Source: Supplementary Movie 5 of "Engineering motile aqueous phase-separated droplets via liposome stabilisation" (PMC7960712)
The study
The authors make cell-sized water-in-water droplets from two polymer solutions, with no cells and no oil. Dextran-rich (DEX-rich) droplets sit in a polyethylene glycol-rich (PEG-rich) solution, with liposomes added as stabiliser. They test how the droplets respond when the surrounding liquid is changed locally, mainly by adding water to one side of the chamber.

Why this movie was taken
It is a control in which extra DEX-rich phase, instead of water, is added to the emulsion. The liposomes are mostly the charged lipid DOPG with 1.5 mol% PEG-lipid, and carry a rhodamine-labelled lipid. Single panel, greyscale, apparently the rhodamine channel: bright signal shows where liposomes are. The side of addition, the added volume and the exact moment of addition relative to the first frame are not stated. 121 frames; the printed clock runs 00:00 to 02:00, read as minutes:seconds, so about 1 s per frame. Scale bar 50 µm.

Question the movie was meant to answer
What happens to the number, position, size and liposome coating of the droplets when DEX-rich phase is added?

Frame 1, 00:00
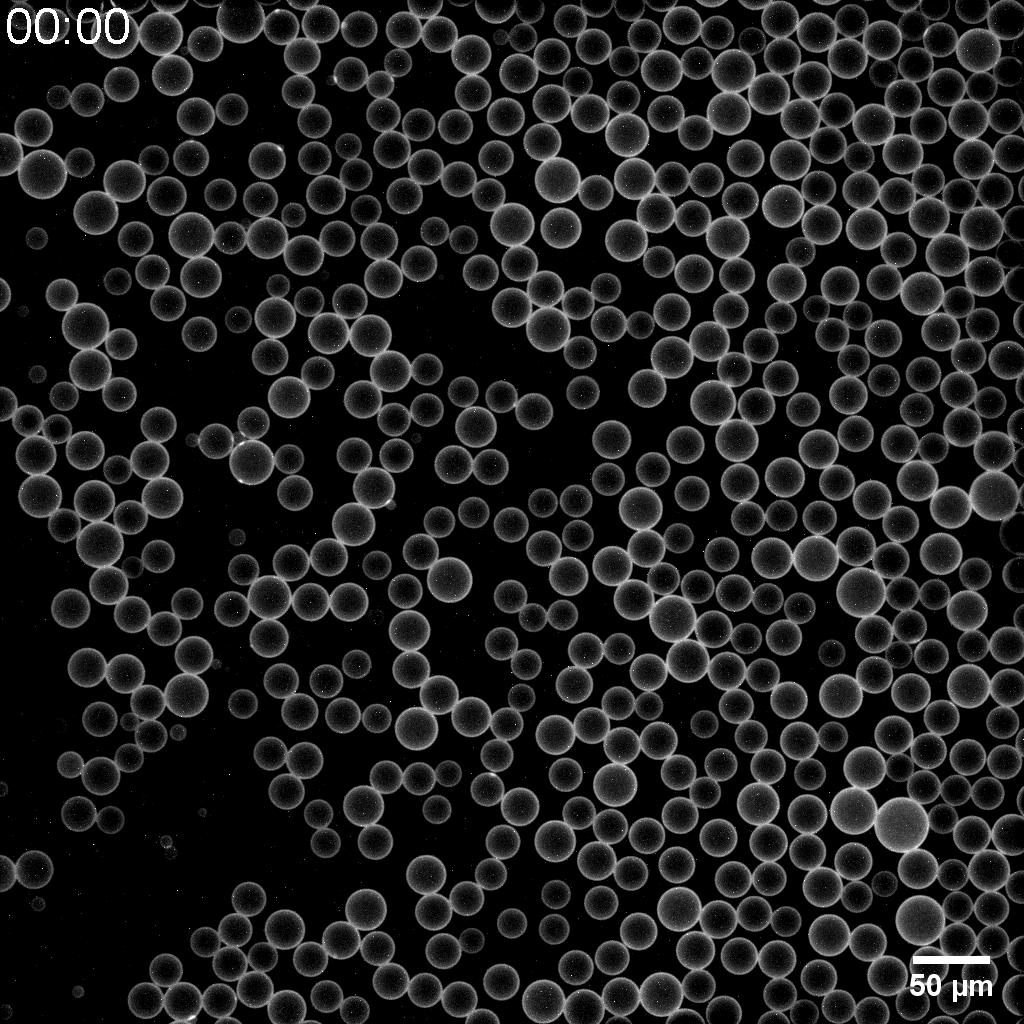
This is a cell-free model of a compartment: dextran-rich droplets suspended in a PEG-rich solution. Both phases are mostly water and separate because the two polymers demix, so the interface between them has very low tension (in general about 10⁻⁷ to 10⁻⁴ N/m, PMC5062572) and bare droplets would normally merge. Here liposomes collect at that interface and act as a particulate coat rather than a continuous lipid membrane. The negatively charged DOPG and the PEG-lipid probably keep neighbouring coats apart by electrostatic and steric repulsion, while water and small solutes can still pass.

Adding water would dilute the polymers and disturb the phase balance; adding DEX-rich phase asks whether extra liquid without that dilution does the same, although it can still cause flow and supply new, perhaps uncoated, dextran-rich volume.

At this point the emulsion looks stable. Hundreds of round droplets, mostly about 13–26 µm across with a median near 19 µm and a few reaching about 35 µm, carry continuous rhodamine-lipid rims, and many touch in chains and clusters without merging, so the coat is resisting coalescence. The rims are about equally bright all the way round, so the liposomes are not gathered on one side of each droplet. The droplets are crowded on one side and sparse on the other, but one frame cannot say whether the addition caused this. The weak interior signal could be liposomes inside or out-of-focus coat; small, dim circles may be droplets cut off-centre. Rare bright specks at contacts are probably liposome aggregates.

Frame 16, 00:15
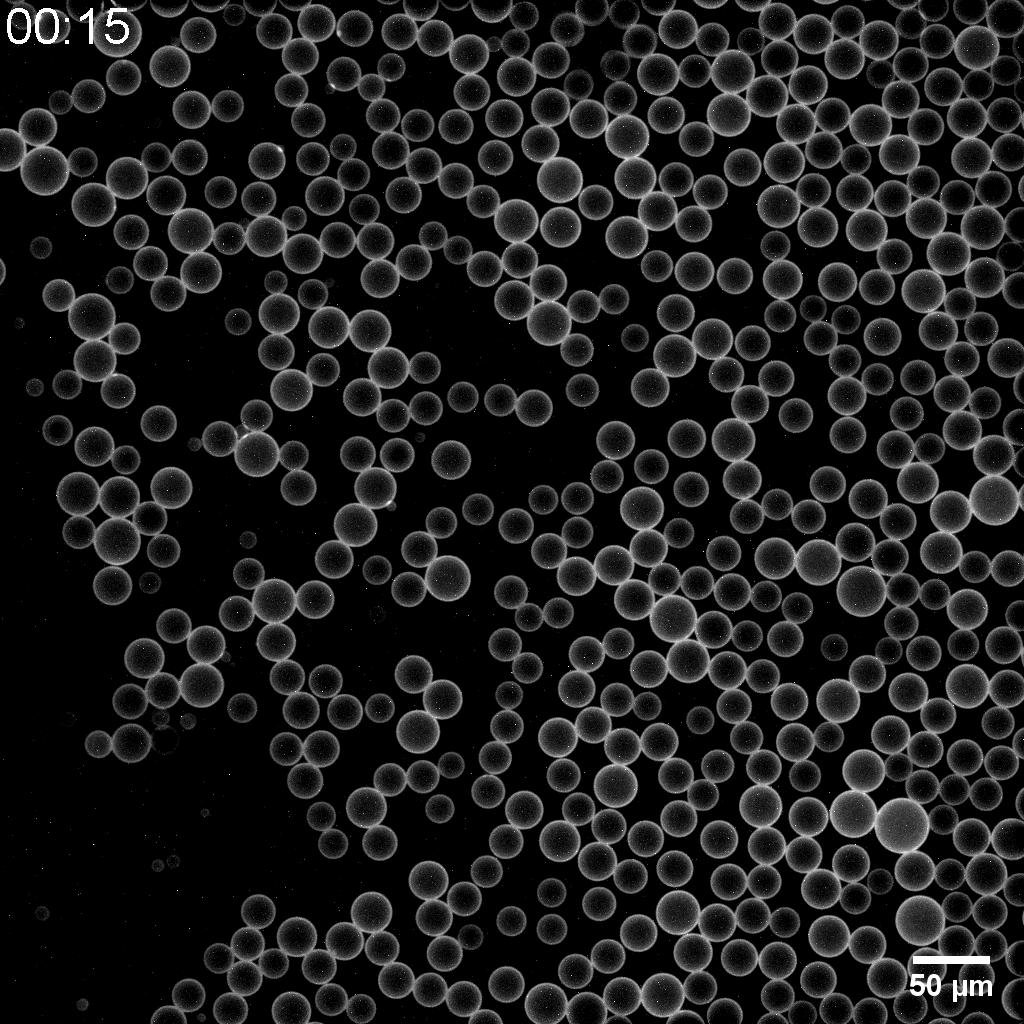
The coating still protects droplets from one another, but the emulsion is now losing them one at a time. Full-sized droplets drop out of chains and clusters from the first seconds, most of them between one frame and the next, so within about a second. The losses open gaps on the sparse side and, less often, hundreds of micrometres inside the crowded region. The neighbours I can follow keep their size and intact rhodamine-lipid rims, so simple pairwise merging, which should enlarge a partner, is not the main explanation. Nor does gradual shrinkage fit, because a droplet is at full size in its last frame.

A likely route is fusion with uncoated DEX-rich liquid above or below the focal plane, perhaps the added phase; movement out of focus could look the same, and one optical plane cannot separate them. Faint debris where small droplets vanished at the cluster edge may be shed liposomes.

Clusters on the sparse side also drift roughly 10–30 µm toward the crowded side, which barely moves, suggesting local flow. The stability inferred at 00:00 therefore covers droplet–droplet contacts only.

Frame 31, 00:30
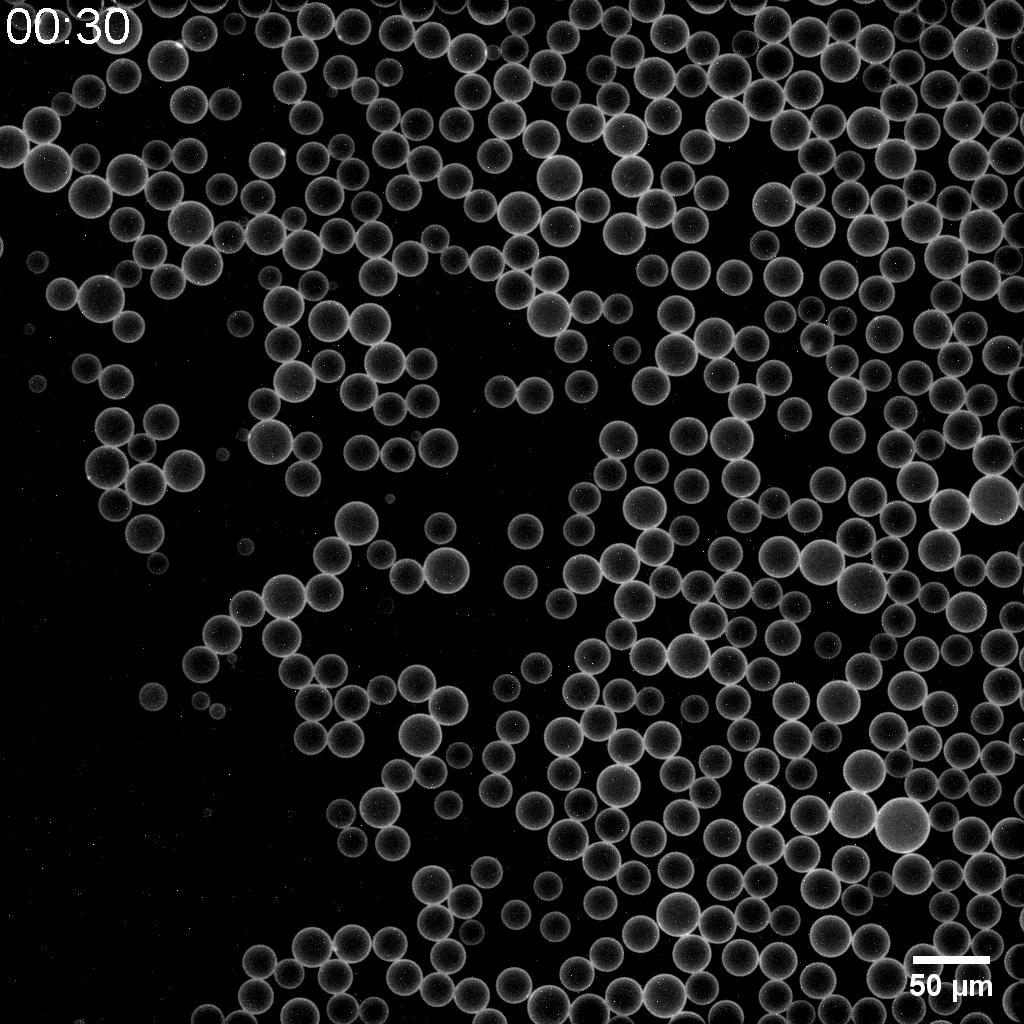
The emulsion keeps losing whole droplets without coarsening: its dextran-rich volume is probably passing into a DEX-rich layer outside this optical plane, not into neighbouring droplets. Chain and cluster members vanish within about a second, while the droplets they touched keep their size and rhodamine-lipid rims. Some of the largest droplets deep in the crowded region go the same way, for example ones about 26 and 28 µm across around 00:20 and one about 30 µm across at 00:30. Over these 15 s the sparse side loses nearly a fifth of its droplets and the crowded half about 3%. That would suit DEX-rich liquid arriving from the sparse side, but the side of addition is unknown, and the interior losses show that a droplet need not lie beside the clearing to be lost.

Defocus is now a weaker explanation, because a 30 µm droplet would have to leave the plane within a second while its neighbours stay sharp; it is not ruled out.

Each loss also cuts a chain. On the sparse side the fragments shift and regroup, and one isolated droplet moves about 40 µm to rejoin its cluster. Residual flow probably carries them, perhaps helped by PEG-driven depletion attraction. The crowded side barely moves, and its liposome coats still prevent visible pairwise merging.

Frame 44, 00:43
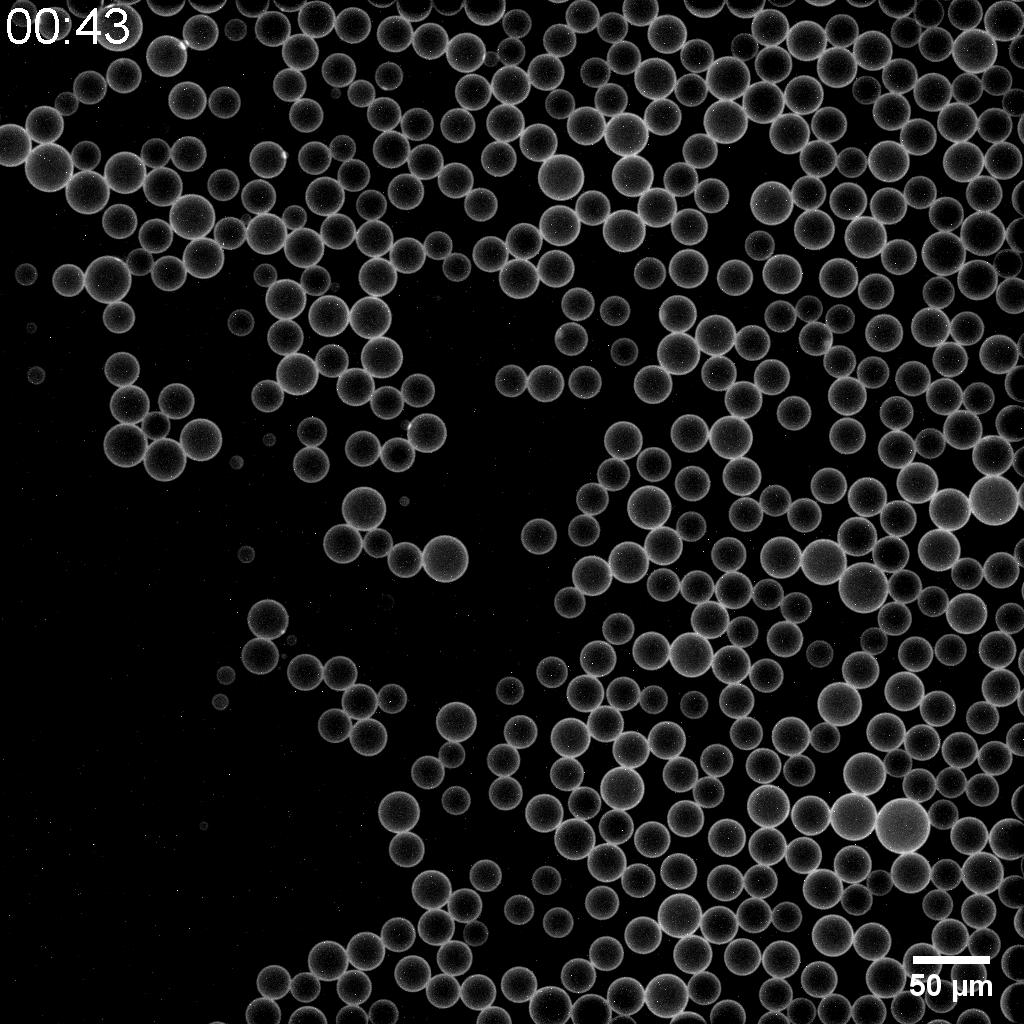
The droplet loss is still removing one whole droplet at a time, and it is eating back the edge of the emulsion. Chains and clusters bordering the droplet-poor area lose droplets up to nearly 30 µm across, most within about a second. Touching partners survive at their original size with continuous rhodamine-lipid rims, still arguing against pairwise merging and for fusion with DEX-rich liquid out of plane, though the fusion itself remains unseen.

In the central chain, the largest droplet vanishes at about 00:35 and its two flanking droplets come into contact without merging, so their coats still hold. A bright speck appears at that new contact, possibly liposomes shed by the lost droplet. Specks also sit on droplets beforehand, so this is weak evidence.

Surviving clusters travel, the tip of the lower chain by nearly 40 µm, upper and lower ones moving apart as well as toward the crowded side. That suggests flow spreading outward from the droplet-poor area, perhaps with the added phase. The crowded half barely moves but still loses about 3% of its droplets, scattered through it, against more than 10% nearer the clearing.

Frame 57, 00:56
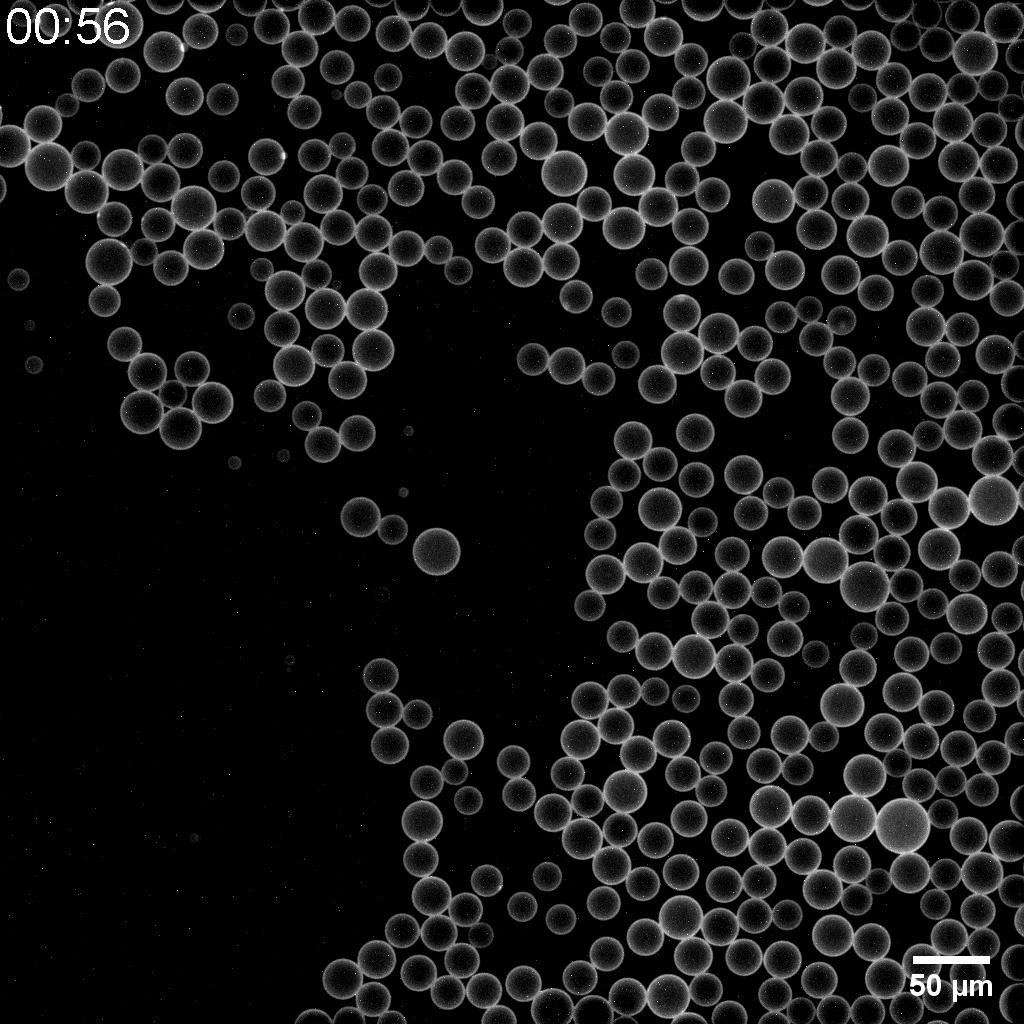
The droplet-poor area keeps advancing, still by loss of whole dextran-rich droplets. At 00:47 the large upper droplet of the central cluster dims, rim and interior together, without obviously shrinking, and it is gone by 00:48. That argues against slow dissolution and fits abrupt emptying into out-of-plane DEX-rich liquid, though frame averaging or defocus could also cause the dimming.

The cluster's linking droplet goes a second later, leaving a pair and one large droplet, all unchanged in size. Elsewhere, an isolated droplet reaches the crowded edge, touches it around 00:50 and disappears by 00:52 without enlarging its neighbours, so contact with coated droplets still does not mean merging with them.

Upper clusters move upward and lower chains toward the crowded side by roughly 10–20 µm, consistent with outward flow. Small, dim droplets in the clearing are lost too: three vanish at 00:49–00:50, touching no visible droplet. Of those that remain, some move only 2–6 µm and others 14–19 µm, so they may lie at different depths. The remaining coats look continuous, and the dense interior stays mostly intact apart from scattered losses.

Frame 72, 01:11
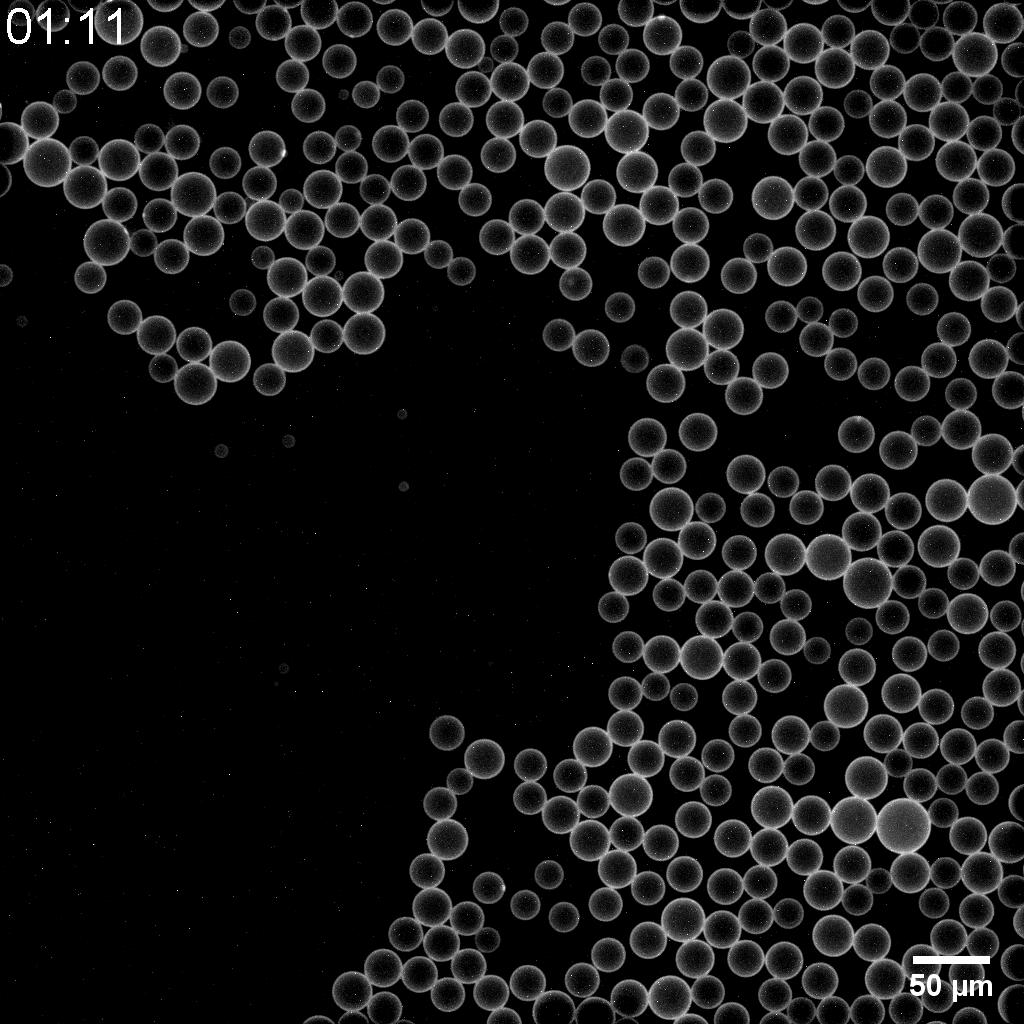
The emulsion's edge keeps losing whole droplets, and now one droplet goes with nothing to merge with in this plane. In the central trio, the linking and largest droplets vanish between 01:01 and 01:04. Their former neighbour stays the same size with a continuous rhodamine-lipid rim, remains through 01:08 with only a tiny, dim droplet nearby, and is gone by 01:11. That strengthens the case for fusion with out-of-plane DEX-rich liquid. Dextran-rich phase is generally denser, so it could be spreading beneath the droplets, but defocus is still possible.

Bordering clusters also lose members singly and the survivors close ranks without enlarging, so their coats still resist pairwise merging. One droplet of the lower cluster outlasts its partners and travels about 55 µm toward the crowded edge, while upper clusters retreat upward, consistent with continued outward flow. Several tiny, dim droplets persist in the clearing and move much less, perhaps because they lie at another depth. The dense interior remains largely intact.

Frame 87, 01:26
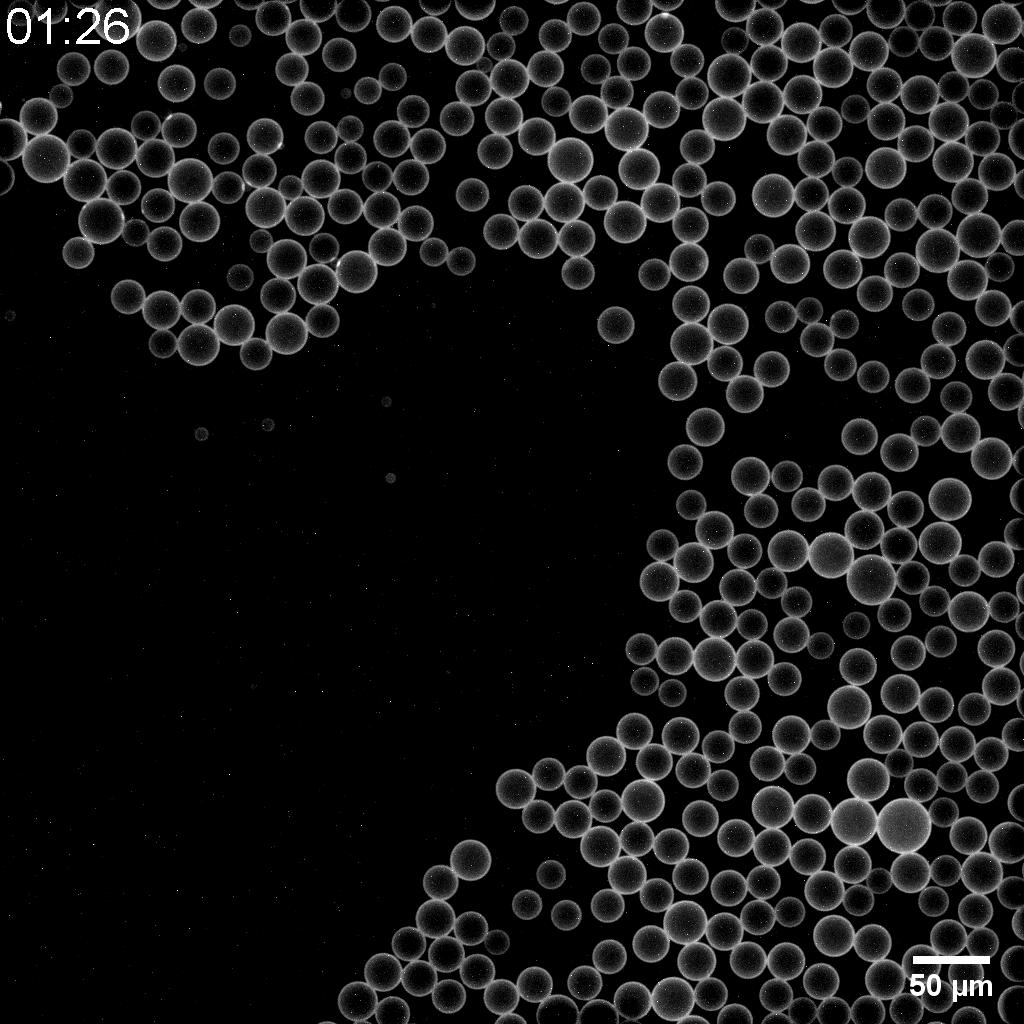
The clearing keeps widening by whole-droplet loss, and the crowd itself goes on losing a droplet here and there. A roughly 30 µm interior droplet is present at 01:16 and gone by 01:18, while its touching neighbours stay the same size and barely shift. Such losses, scattered through the crowded half at about 3–4% of its droplets per 15 s, have hardly changed in rate since 00:15. Loss therefore does not require an exposed edge, which fits fusion with DEX-rich liquid above or below, though that liquid remains unseen.

At the upper edge a large droplet vanishes at 01:21 and its partners remain unenlarged. Two smaller droplets flanking another go between 01:24 and 01:26; the survivor looks little changed, but one small merger would be hard to measure. A new bright speck at an upper-cluster contact could be shed liposomes.

The surviving edges retreat up to about 25 µm outward, rims intact. The tiny, dim droplets in the clearing also drift roughly 10–18 µm toward the upper clusters, so they are carried with the outward movement and are not stuck to a surface.

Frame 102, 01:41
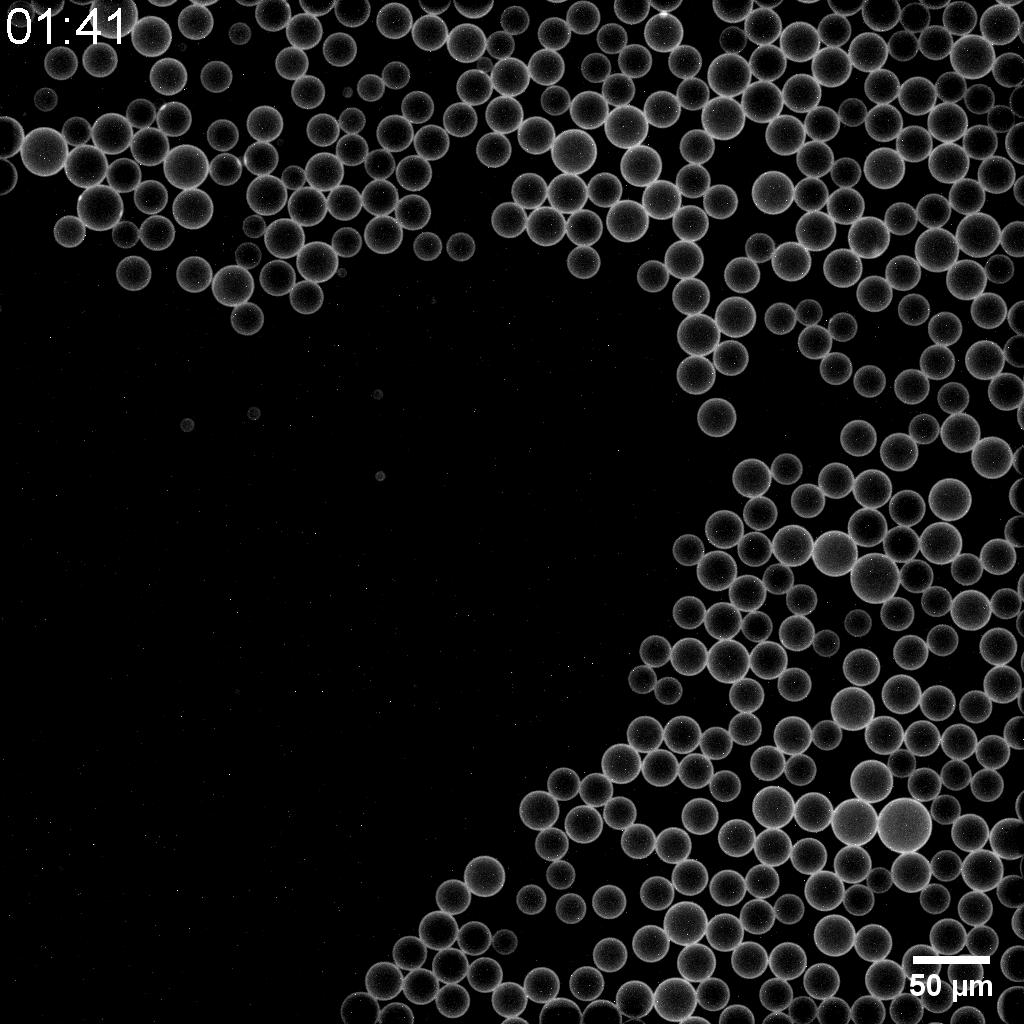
The emulsion keeps losing whole droplets one at a time, without coarsening. In the upper cluster, a large droplet is gone by 01:28, another by 01:31, and two touching droplets go one after the other, the smaller at 01:39 and the larger at 01:41. In the two seconds between, the larger one keeps its diameter of about 25 µm, so it did not take up its partner's volume, and the neighbours left afterwards also keep their size and continuous rhodamine-lipid rims. Each droplet therefore probably fused separately with out-of-plane DEX-rich liquid; no intermediate is visible.

Where the first droplet vanished, a tiny, dim droplet remains through 01:41. It could be a remnant of incomplete fusion, suggesting an origin for the tiny droplets in the clearing, or a separate droplet previously hidden by its neighbour.

A roughly 25 µm droplet at the lower edge also disappears, leaving a gap. Surviving edges retreat outward by up to about 25 µm, while the tiny droplets drift only about 7–12 µm, consistent with slower flow at their depth or position. The deep crowd remains mostly intact.

